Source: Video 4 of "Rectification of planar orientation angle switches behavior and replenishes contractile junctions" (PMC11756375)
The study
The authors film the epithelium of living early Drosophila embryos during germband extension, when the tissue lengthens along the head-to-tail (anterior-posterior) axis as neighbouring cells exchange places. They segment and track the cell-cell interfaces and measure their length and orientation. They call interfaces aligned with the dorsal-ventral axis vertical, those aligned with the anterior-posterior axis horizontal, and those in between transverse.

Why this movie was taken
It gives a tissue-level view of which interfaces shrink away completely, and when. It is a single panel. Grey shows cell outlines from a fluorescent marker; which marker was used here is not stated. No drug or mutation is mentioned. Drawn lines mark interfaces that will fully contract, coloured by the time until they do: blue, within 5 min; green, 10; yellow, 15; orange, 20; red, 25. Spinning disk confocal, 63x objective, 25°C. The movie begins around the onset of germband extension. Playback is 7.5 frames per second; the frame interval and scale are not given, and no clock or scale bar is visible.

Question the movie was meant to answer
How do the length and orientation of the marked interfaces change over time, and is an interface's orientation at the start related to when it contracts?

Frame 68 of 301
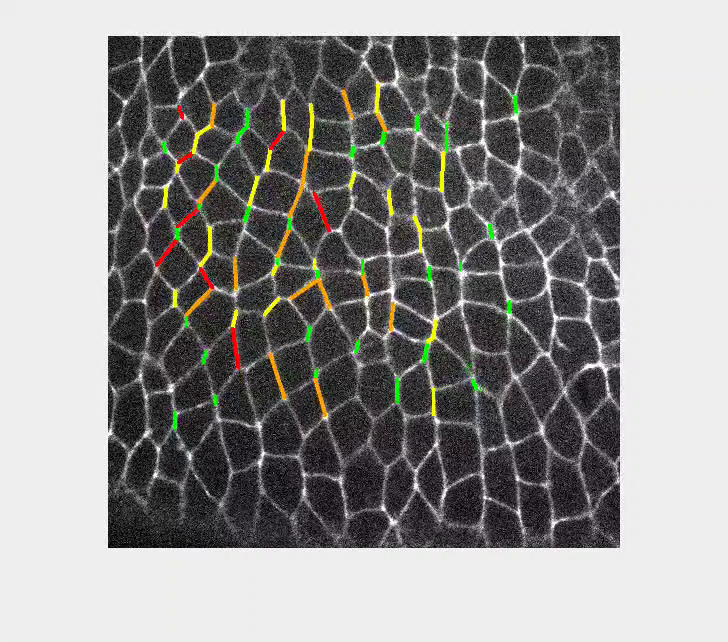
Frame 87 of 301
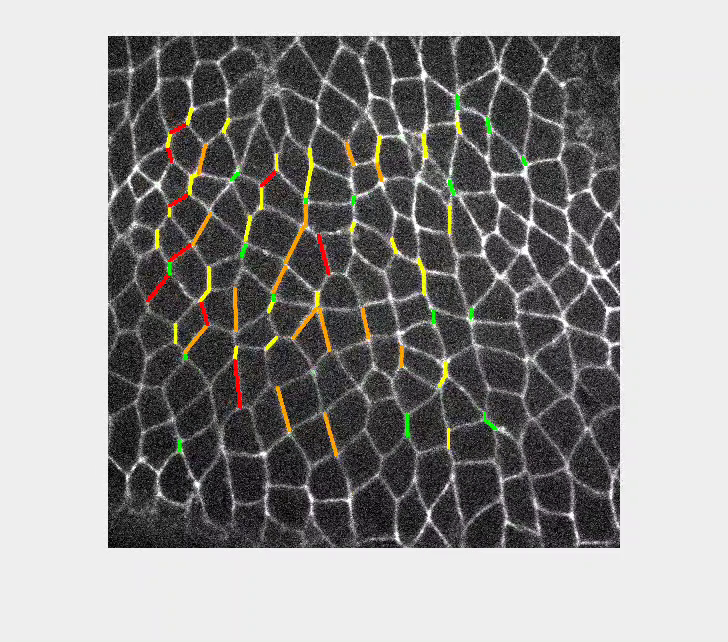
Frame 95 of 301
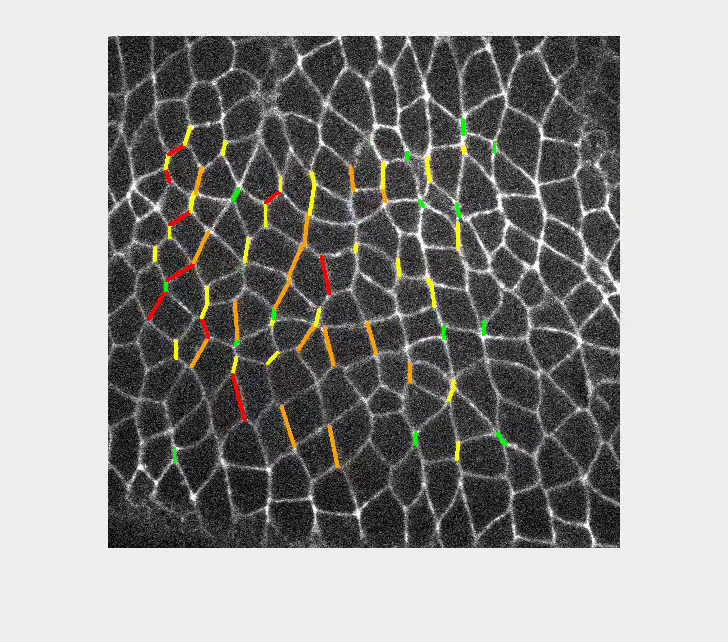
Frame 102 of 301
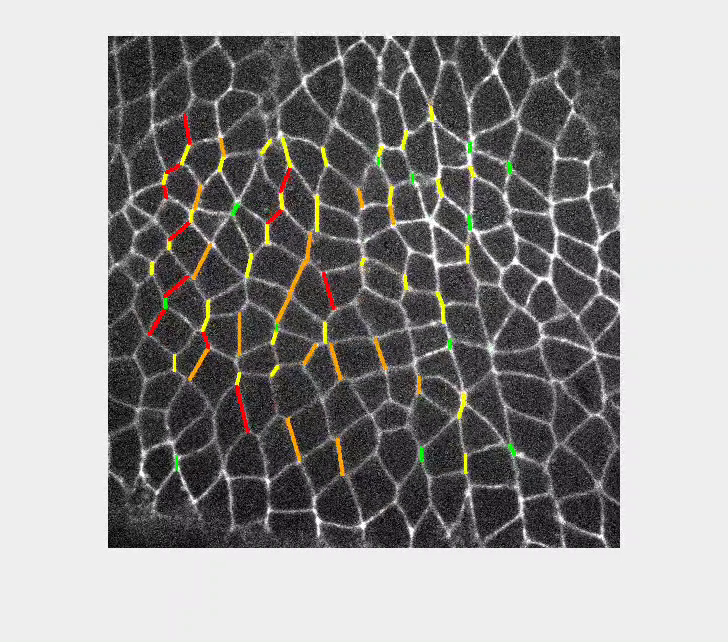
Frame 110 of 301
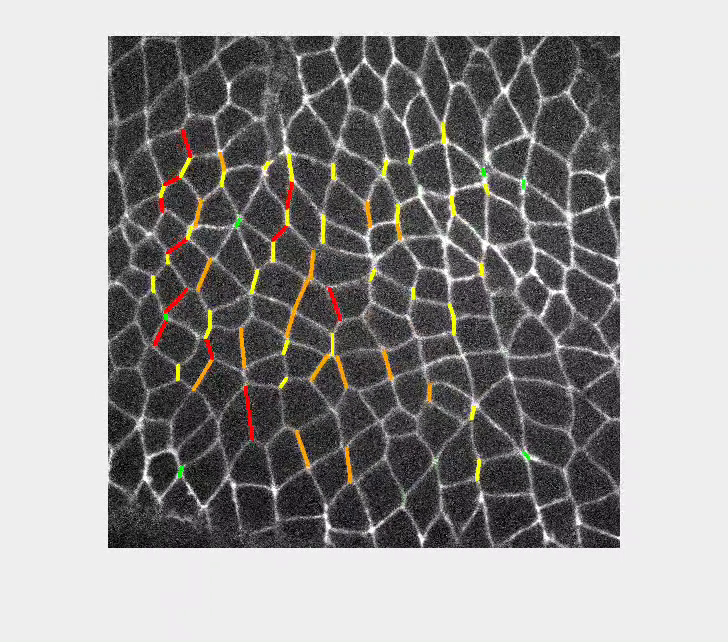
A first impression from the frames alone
Contraction passes in order down a chain, each member holding or growing before its turn. Once the 10-minute links between them collapse (frames 68-95), three late interfaces form an almost continuous steep line. The uppermost shrinks first (about 136-168), while the one below lengthens by about a tenth. The second then contracts, and the third last (gone by about 196). The order is seen in the frames. My inference is that a contracting member pulls on a shared vertex and holds its neighbour extended until the vertex splits, so chain position may set timing as well as starting angle. A myosin pulse travelling along the chain, or chance ordering among three interfaces, would look the same.

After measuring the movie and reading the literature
Three neighbouring cell edges vanish in order, probably chance
In one chain in one fly embryo, three cell edges lying end to end disappear from top to bottom, but the lower two had shrunk earlier, newly grown edges already separated all three, and the small regrowth that suggested turn-taking is common among edges in this movie.

The two decisive tests, cutting one edge and following myosin, cannot be run on this movie, and my test for order along other chains failed on a case I can see. What follows is one chain in one embryo, plus comparisons within that movie.

During germband extension neighbouring cells swap places: a near-vertical edge shrinks to a point and a new, roughly horizontal edge grows from it. The first reader saw three late edges lying end to end and proposed that contraction passes down them, each held stretched until its turn.

The order of loss is there. At about 5 s per frame, the upper edge is last drawn at frame 167, the middle at 187, the lower at 200. While the upper shrinks, the middle grows from 32.8 to 35.5 px, about 8%.

Three measurements go against a relay. First, the middle edge had already fallen from about 40-42 to 27-28 px between frames 86-95 and 125-128, so it did not hold its length. Second, the upper and middle edges had stopped sharing a vertex by frame 116, before most of the upper edge's contraction; gaps of 5-12 px, filled by membrane, lie between them. Third, the growth is not special: the lower edge, not next to the upper one, grows equally fast (+1.38 against +1.41 px/min), and 25 of 47 comparable tracks rise by 8% or more. Later the middle and lower edges shrink together.

Partners of fast-contracting edges were compared with matched distant edges. Aligned pairs with a gap show no excess growth (-0.19 px/min, CI -0.97 to 0.53, 38 pairs); about 1 px/min would have been detected. Touching pairs give +0.63 (CI -0.40 to 1.60, 26 pairs), leaning the reader's way but inconclusive. Triplets lost in order were a minority at all settings, from 1 of 14 to 9 of 67, but the detector missed a visible triplet. I therefore withdraw any rule about other chains.

The source paper's Fig. 7, from the same data, draws this geometry: a link collapses, its flanking edges line up, a new edge parts them, and they steepen toward contraction. Its Fig. S2 A plots an edge that briefly re-elongates before its final contraction. Neither addresses order. Earlier work shows connected edges lengthening as one contracts, with independent vertices (PMC6037471).

Seen: one ordered loss, early shortening, separated vertices. Inferred: ordinary staggered exchanges. Untested: why the order was top to bottom. Three edges vanish in a monotone order by chance one time in three.

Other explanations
1. First reader's mechanism (pull on a shared vertex holds the neighbour extended until it splits): about 5%. For: M rises while U contracts, then falls. Against: the vertex had split by about 116; M had already shortened; L rises as fast as M. Partner test: aligned pairs with a 9-20 px gap, U-M's configuration, show excess -0.19 px/min (CI -0.97 to 0.53, 38 pairs). Planting +1 px/min gives a CI just above zero (0.03 to 1.58), so effects of about 1 px/min or more would be seen and smaller ones missed. Touching pairs: +0.63 (CI -0.40 to 1.60, 26 pairs), which neither supports nor excludes it; shared-vertex placement error could contribute (inference). The planting is a simple additive shift, so it checks precision only.
2. Travelling myosin pulse: about 3%; untested, no myosin channel. M and L decline in parallel.
3. Coupling through shared cells or area oscillation as a contributor to M's rise: about 25%, overlapping with the best explanation; untested.
4. Drawing artefact: about 5% for the loss order (membranes agree), about 25% for M's 8% rise.
5. Chain position affects timing in another way, flanks before middle: about 10%. The first count suggested it (11 of 14; within-triplet shuffle P about 0.00025 for 11 of 13, triplets not independent), but it is not robust: settings giving more triplets range from 17 last / 4 first to 27 last / 16 first.

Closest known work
PMC11756375 (source, opened): nearest. Same movie data, same geometry (Fig. 7) and a single-edge rebound (Fig. S2 A). Differs: no order analysis within chains.
PMC6037471 (opened): connected transverse edges lengthen as a T1 edge contracts with total length conserved; vertex pairs joined by a contracting edge move independently; steps follow area oscillation. Differs: those transverse edges touch the contracting edge, whereas U and M are separated.
PMC11658770 (opened): an alternating pattern of high and low inferred tension gives coordinated T1s in the lateral ectoderm. Differs: tension, not timing along a chain.
PMC10156166 (opened): in a model chain with tension feedback, contraction spreads to neighbouring junctions. Differs: simulation; neighbours are activated, not held.
PMC11500814, PMC4775222: search listing only, not opened.
Left as new: only the loss order in one chain of three, which does not exceed chance.

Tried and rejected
Withdrawn: the claim in my first draft that chains in this movie follow a flanks-before-middle rule. At frame 68 an orange-green-orange (middle-first) triplet is plain to see, yet no such triplet appears in the middle-first list, and the split depends on settings. The detector also cannot rank same-colour members, and triplets overlap.
Pairwise length-rate correlation (rho -0.19 end to end, -0.45 touching but not aligned) points the reader's way, but shared-vertex error and colour class confound it. Matched excess is +0.63 (-0.40 to 1.60) for touching end-to-end pairs and +0.50 (-0.21 to 1.15) for touching non-aligned pairs; neither excludes zero.
Scripts in checks failed in part. The automated M-L split at frame 134 (weak branch peak) was discarded. Searches in checks found nothing closer.

